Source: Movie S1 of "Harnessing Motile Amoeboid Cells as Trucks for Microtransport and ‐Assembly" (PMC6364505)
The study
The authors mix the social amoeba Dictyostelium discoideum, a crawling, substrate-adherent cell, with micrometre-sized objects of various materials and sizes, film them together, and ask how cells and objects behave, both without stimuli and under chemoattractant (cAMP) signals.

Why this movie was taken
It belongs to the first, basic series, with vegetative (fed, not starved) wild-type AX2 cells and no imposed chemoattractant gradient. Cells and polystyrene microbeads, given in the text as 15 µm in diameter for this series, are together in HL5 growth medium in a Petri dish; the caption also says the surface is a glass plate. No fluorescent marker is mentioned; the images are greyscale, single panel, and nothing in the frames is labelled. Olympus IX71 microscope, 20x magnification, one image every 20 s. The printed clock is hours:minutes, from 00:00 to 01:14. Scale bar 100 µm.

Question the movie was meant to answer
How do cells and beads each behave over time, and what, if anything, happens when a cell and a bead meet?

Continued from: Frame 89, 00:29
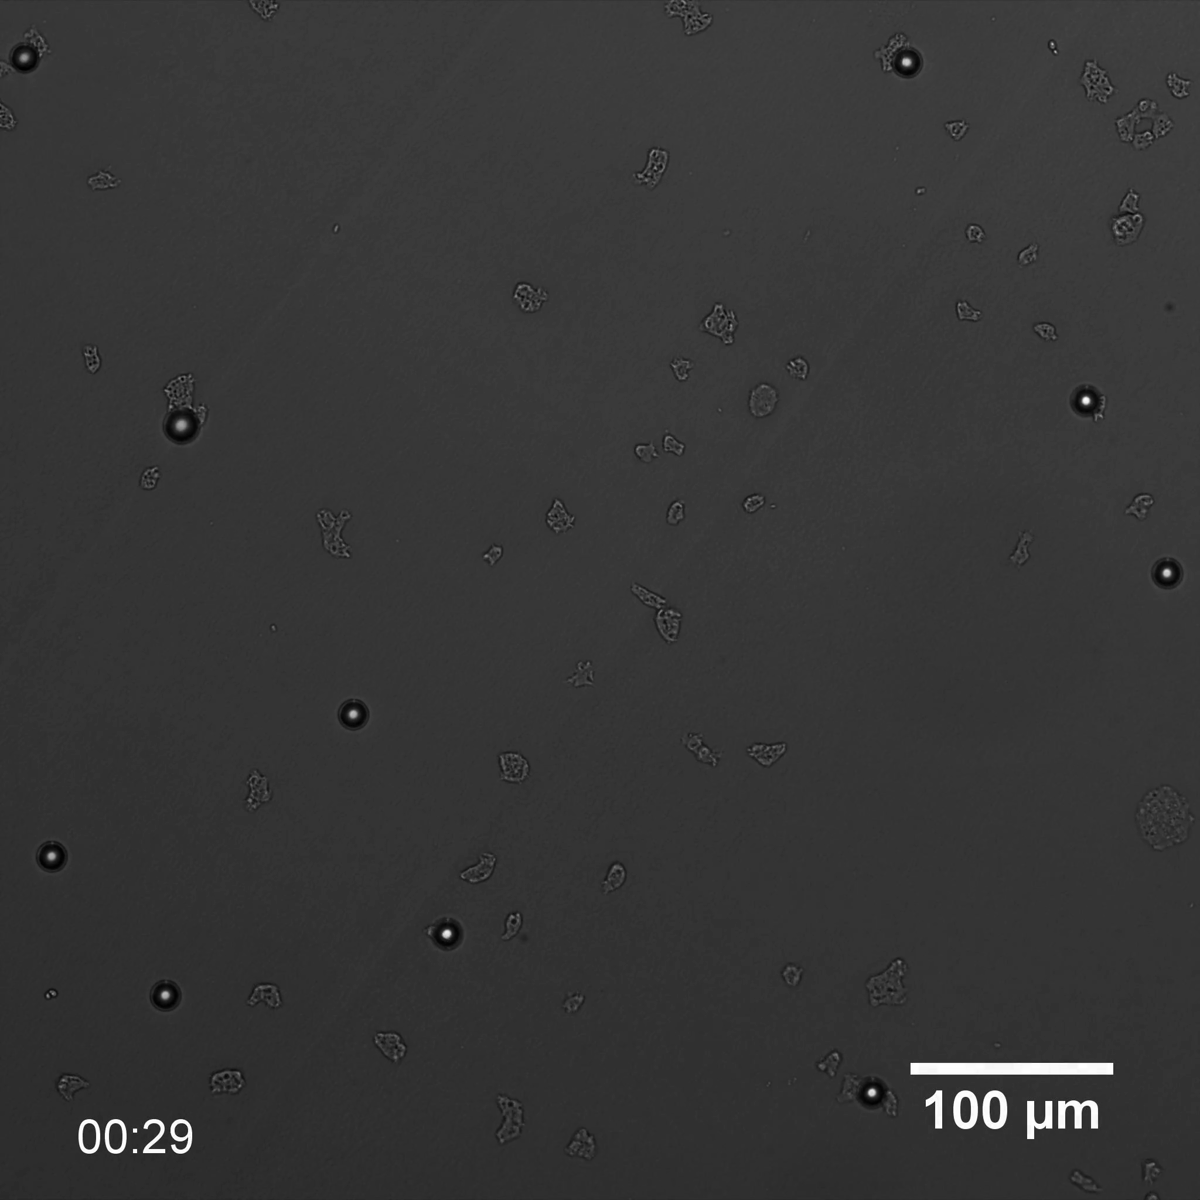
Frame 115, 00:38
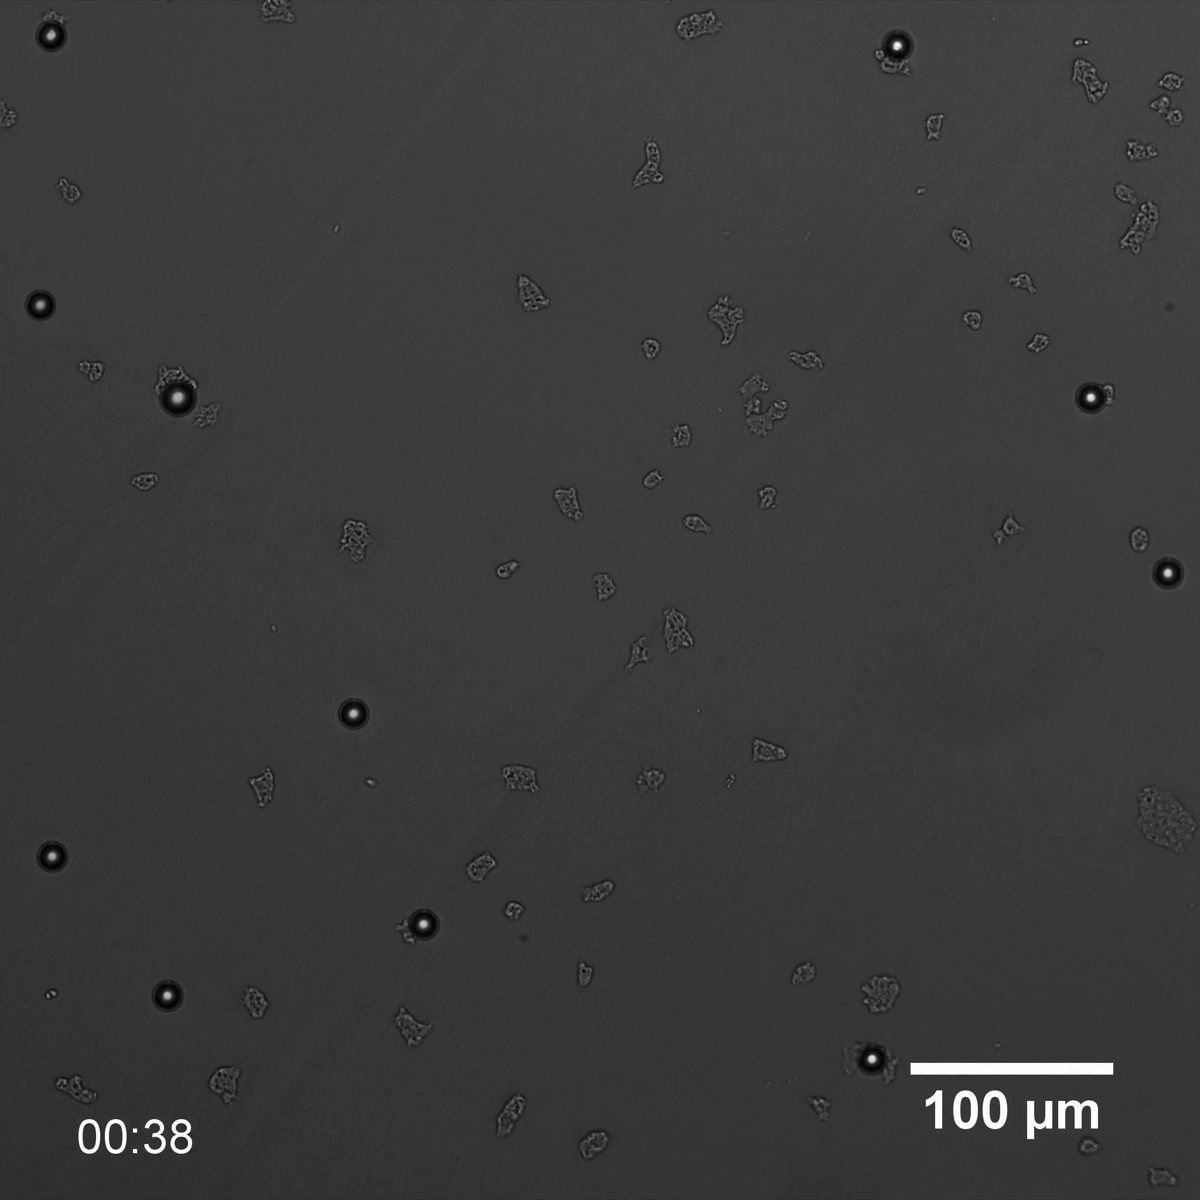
The amoebae are passing bead control from one cell to another, and two divisions have advanced. The small carrier leaves the largest bead within about five minutes, yet the bead continues some 14 µm upward over the large cell's margin. Probably that cell's adhesion now supplies the pull.

A further bead enters from the left edge at about 00:33 and glides inward at 4 to 5 µm/min with no cell visible. The still beads may be stuck, so they do not exclude drift, and drift fits a carrier-less glide in the same general direction as the early ones; a hidden cell is less likely. The top-left bead travels about 17 µm up and right, with its cell now mostly covered. The bottom bead reverses and rises about 17 µm, fastest early, between two cell bodies on opposite sides: one cell stretched beneath it, or two cells sharing it. The lower-centre bead follows its cell about 12 µm left. The right-hand bead drops and returns, for little net gain.

The upper-right ring has come apart into separate cells by about 00:35, strongly favouring division of a multinucleate cell into about four. The rounded disc became a four-part cluster by about 00:31, three flat lobes around a compact central one, supporting mitotic rounding followed by cytokinesis, although bridges may remain.

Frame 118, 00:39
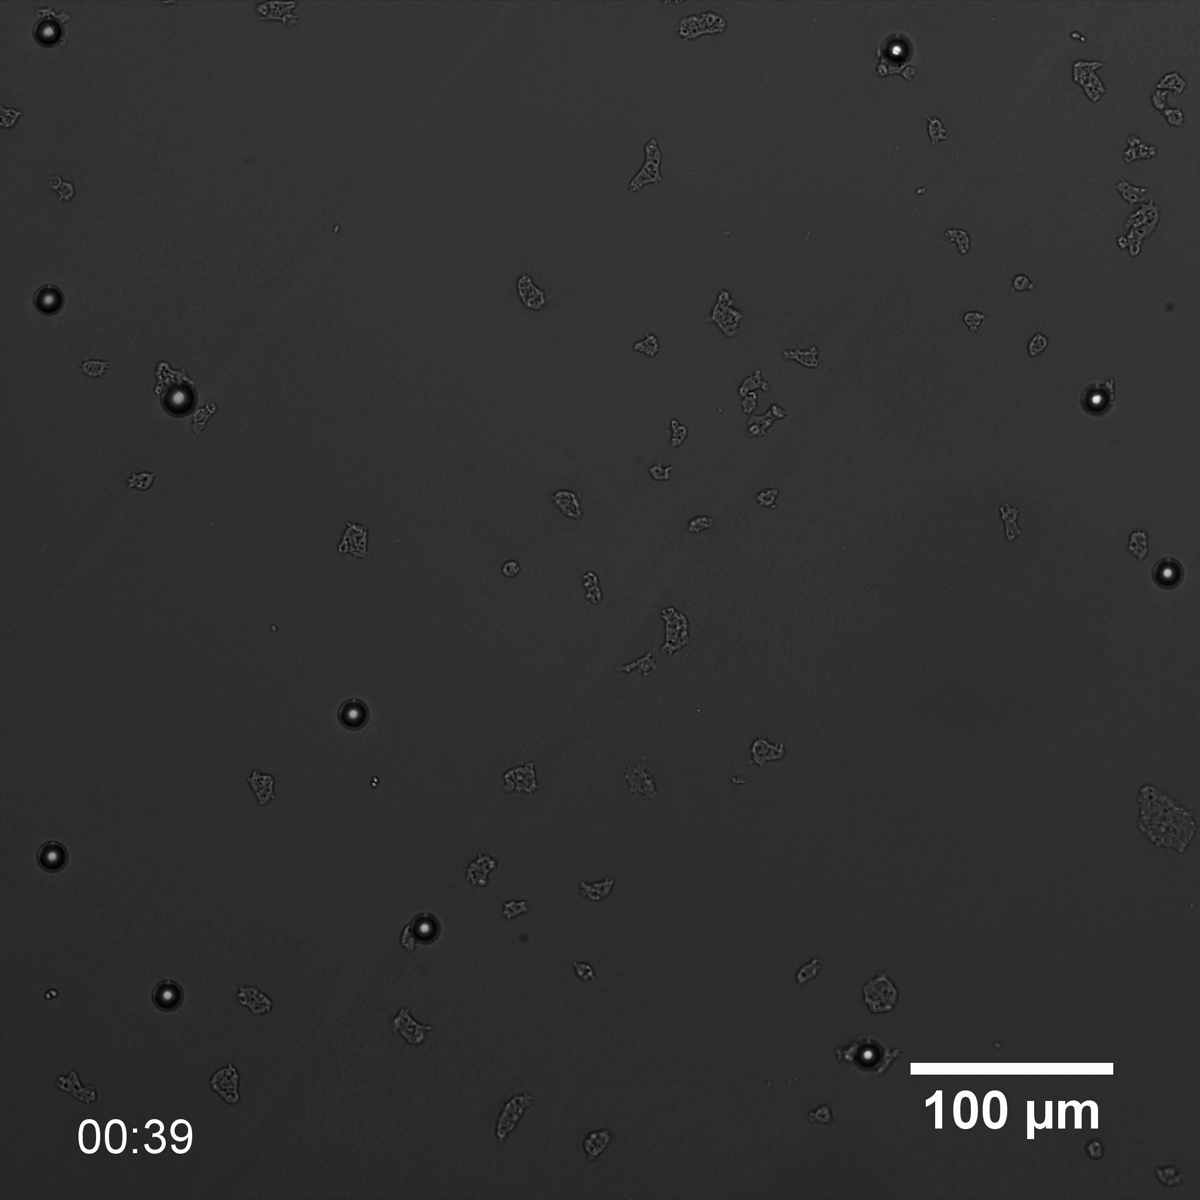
The amoebae keep beads moving with short pulls while their own grip changes. The bottom bead has cell material on two opposite sides, and both sides draw in to narrow protrusions as the bead moves about 3 µm up and left; a stretched cell contracting beneath it, or two cells pulling unequally, could do this. The right-hand bead moves about 3 µm toward and partly over its cell, leaving only a sliver exposed, and the top-right bead is drawn about 2 to 3 µm toward its cell. The bead that entered from the left glides on about 5 µm, still without a visible carrier, and a small paired particle farther down the field drifts the same way, as expected of passive drift. The largest bead holds still although cells touch it; unaccompanied beads stay put.

The upper-right rosette's presumed daughters remain apart and active, further favouring division. The cluster from the rounded disc now looks like two pairs of touching or bridged bodies, so complete cytokinesis there remains unproven.

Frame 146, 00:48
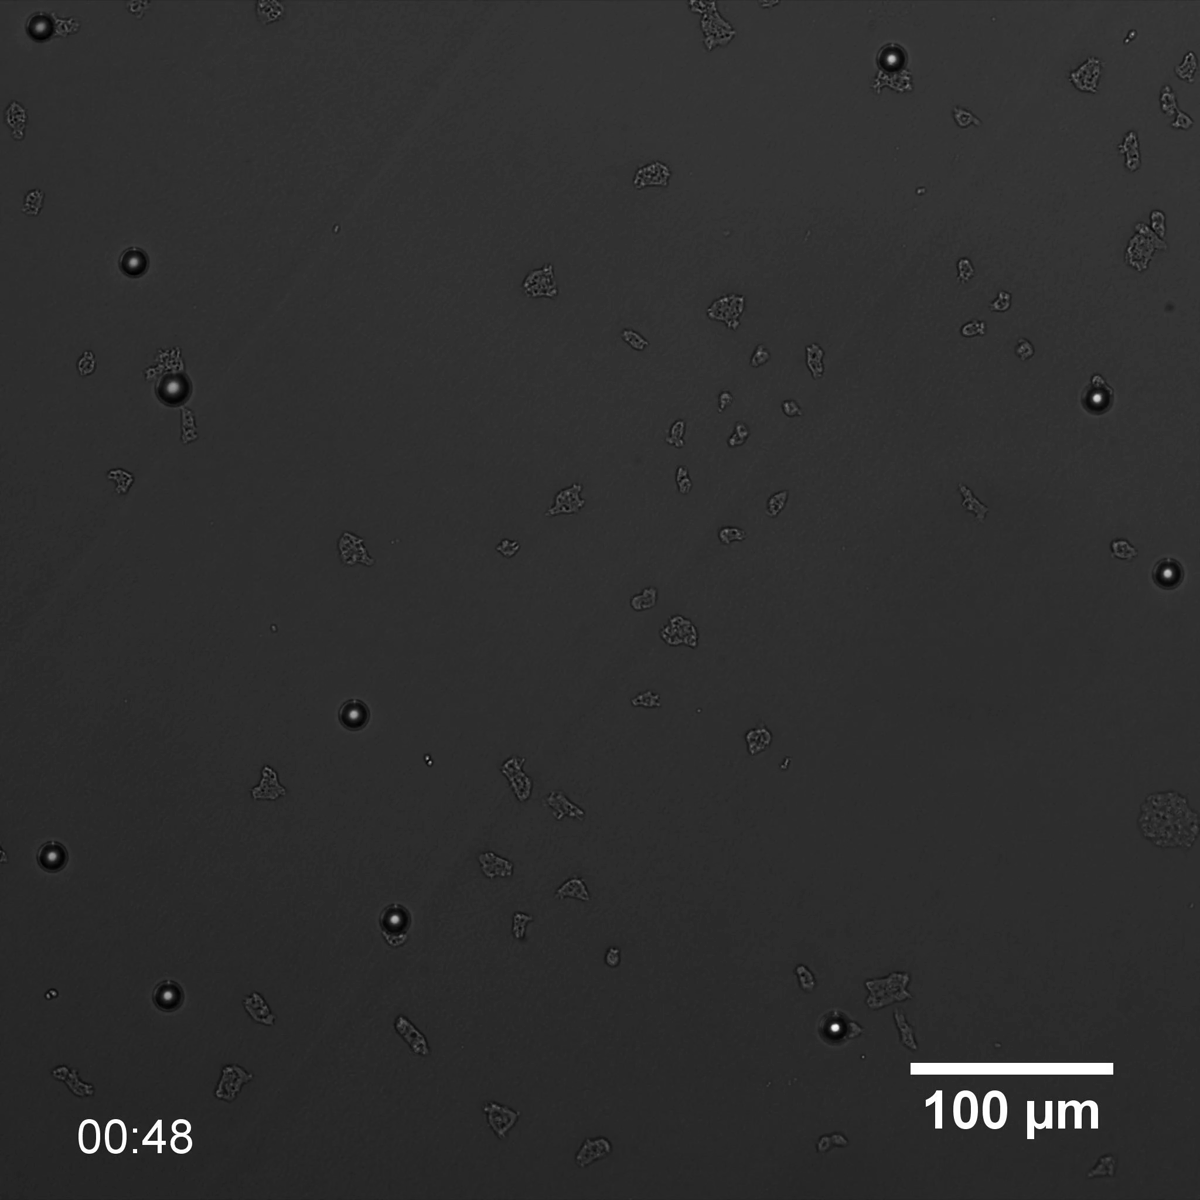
The two cell bodies on the bottom bead part company: by 00:43 the right one has let go and stays behind, while the left one keeps the bead, which then moves about 21 µm up and left, mainly between 00:42 and 00:45, before stalling. Either a cell stretched under the bead has divided or two cells had been sharing it; either way, release by one probably let the other's traction win.

Other carriers are just as uneven. The lower-centre bead travels about 15 µm left, mostly late. The right-hand bead rises about 7 µm and returns as its cell emerges above it. The largest bead gains only about 6 µm between the large cell and a small cell stretched below, possibly because their pulls oppose. Unaccompanied beads stay still.

The bead that entered from the left glides about 46 µm almost straight at a steady 5 µm/min, with no cell visible, unlike any bead with a visible carrier. Small free particles drift right and slightly upward over the same minutes at about 3 µm/min, so slow flow or tilt probably moves them all.

The two touching pairs from the rounded disc have dispersed into about four separate cells by 00:43, strongly supporting division of a multinucleate cell into several daughters, probably with crawling traction helping to break the last links.

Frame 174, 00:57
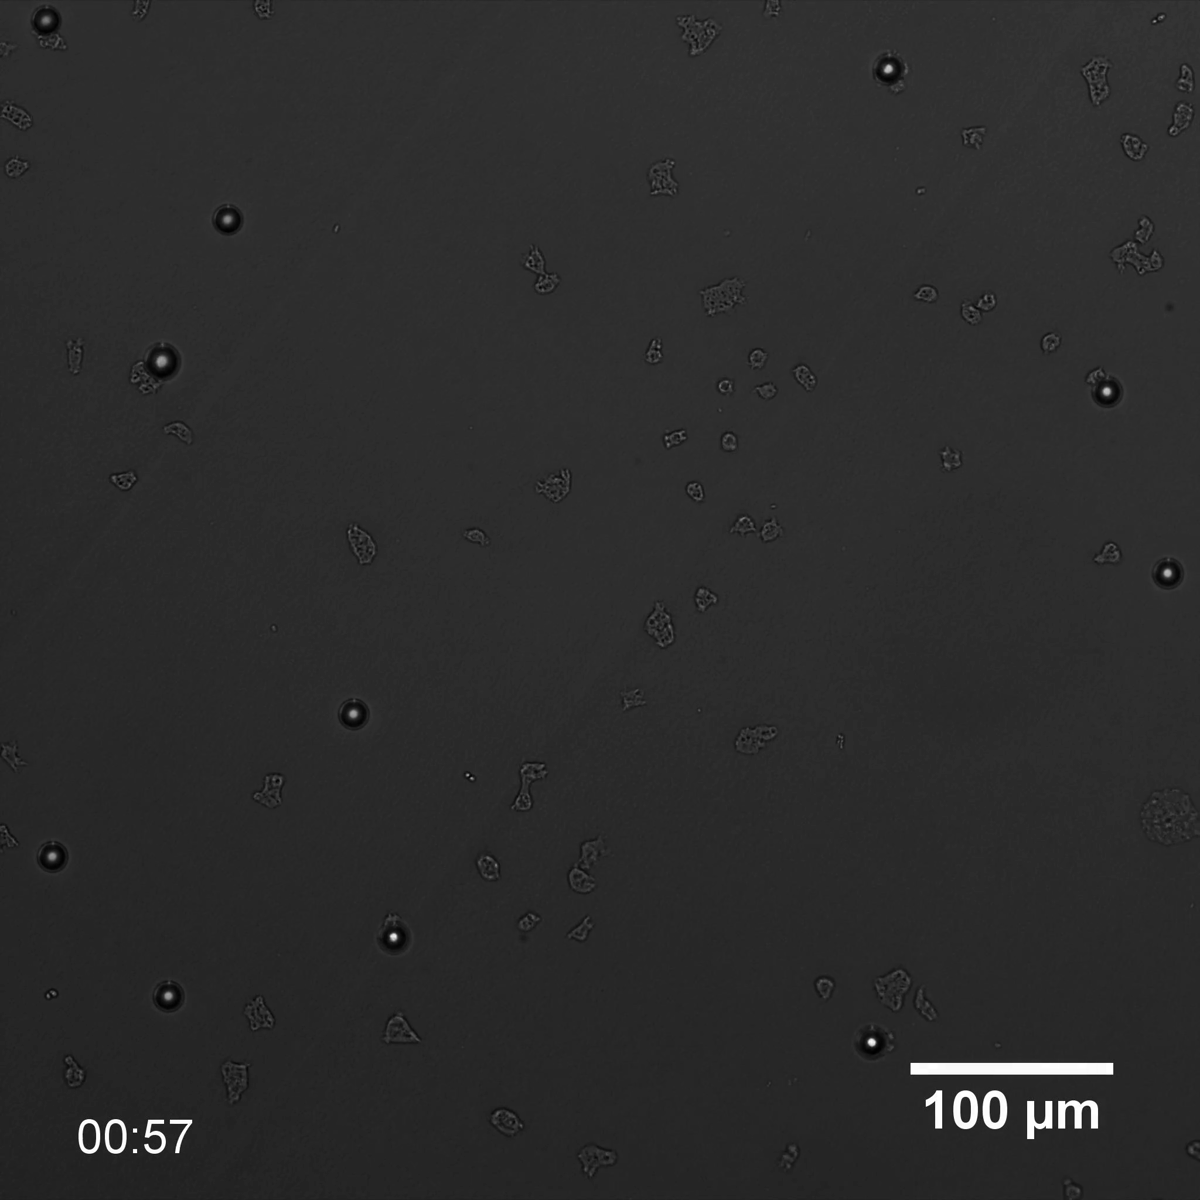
The carriers reverse or re-seat their loads. The bottom bead moves right and down toward the side where its cell showed, pauses around 00:54, then is drawn partway back, for a net 19 µm. The lower-centre bead ends 8 µm lower with its cell now above it, so the cell probably slipped beneath. At the largest bead, the small cell detaches and the bead gains about 14 µm up and left with the large cell alone, consistent with opposing pulls having held it. The unaccompanied beads stay still.

The bead that entered from the left travels another 50 µm at a steady 5 to 6 µm/min, bending slightly upward, with no cell body exposed. It never stalls or reverses as the carried beads do, and the free particles keep drifting right and upward too, so passive drift remains the better reading than one persistent crawler beneath it.

A cell right of the travelling bead elongates, then narrows to two bodies joined at a thin waist by 00:57. This looks like cytokinesis or traction-driven fission, but no clear rounding preceded it and a link remains possible. A second dumbbell near the lower centre is equally unresolved.

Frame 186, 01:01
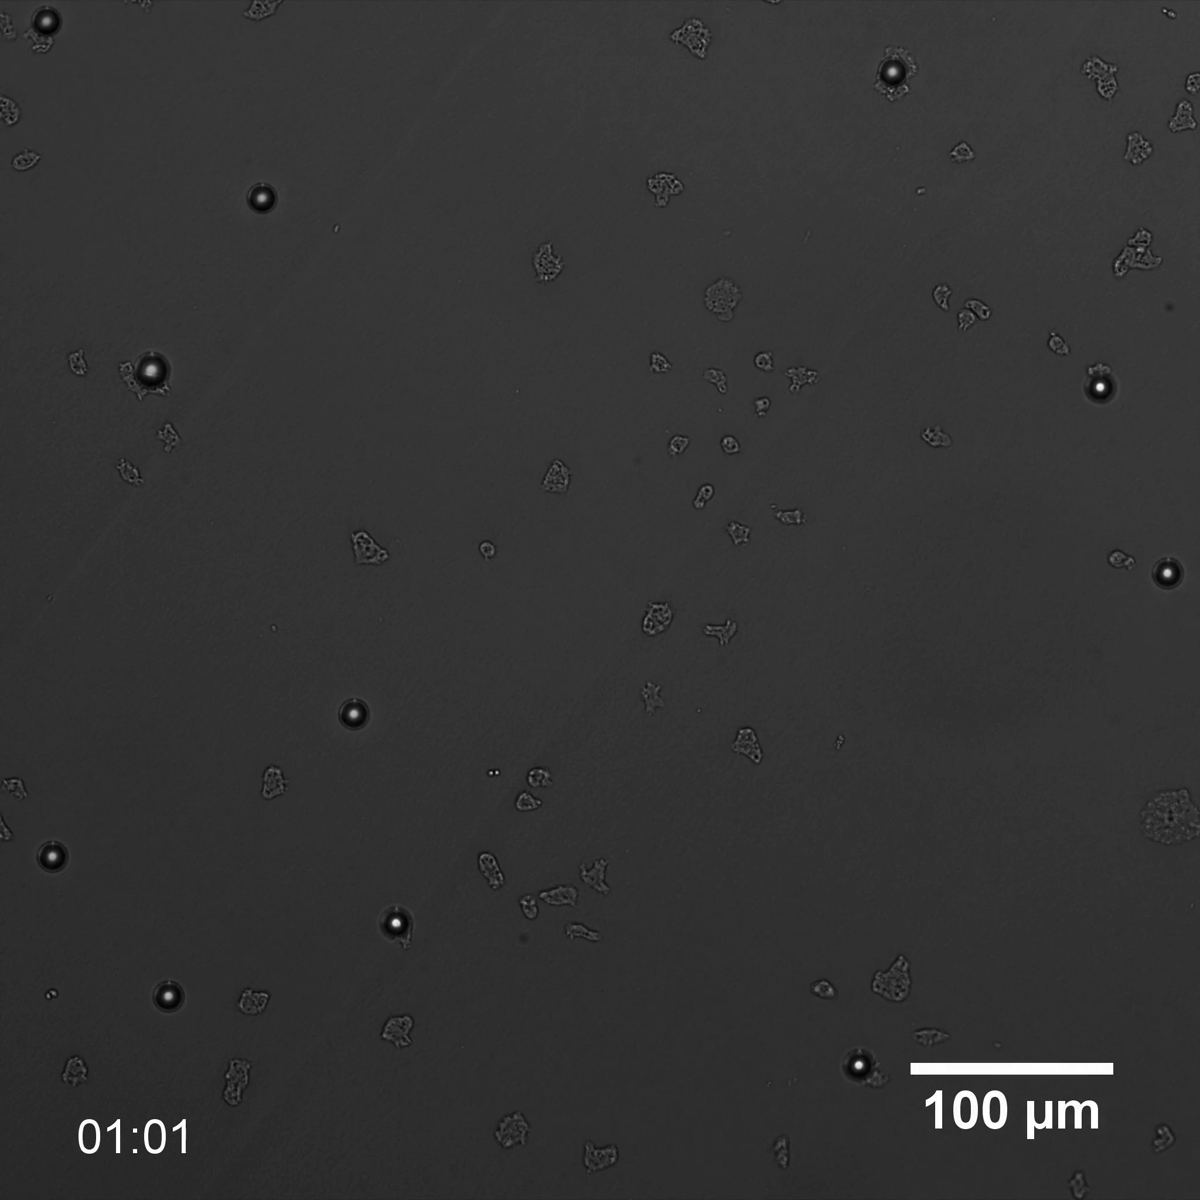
The carriers now show how an amoeba can sit beneath its load. At the top-right bead, the cell has spread until its lobed margin shows all around the bead, which moves only about 2 to 3 µm. This is visible support for cells lying under beads, though partial wrapping is not excluded. The largest bead settles about 7 µm back over its large cell, whose margin now shows on both sides. The lower-centre bead rises about 7 µm, and its cell re-emerges at its right and below it, suggesting the bead rode across the cell.

The bottom bead moves left, then down, net 13 µm, as its cell shifts from its right to below it and then lower right. The travelling bead goes another 20 µm at 5 µm/min with no cell exposed, still consistent with passive drift. Unaccompanied beads stay still.

The lower-centre dumbbell has become two compact bodies lying close together; they may have separated, but at this spacing a fine bridge cannot be excluded. The dumbbell near the travelling bead is now one compact outline, so its separation was incomplete, or the two have rejoined closely. The broad cell above the central group has flattened and smoothed into a disc, perhaps rounding for mitosis.

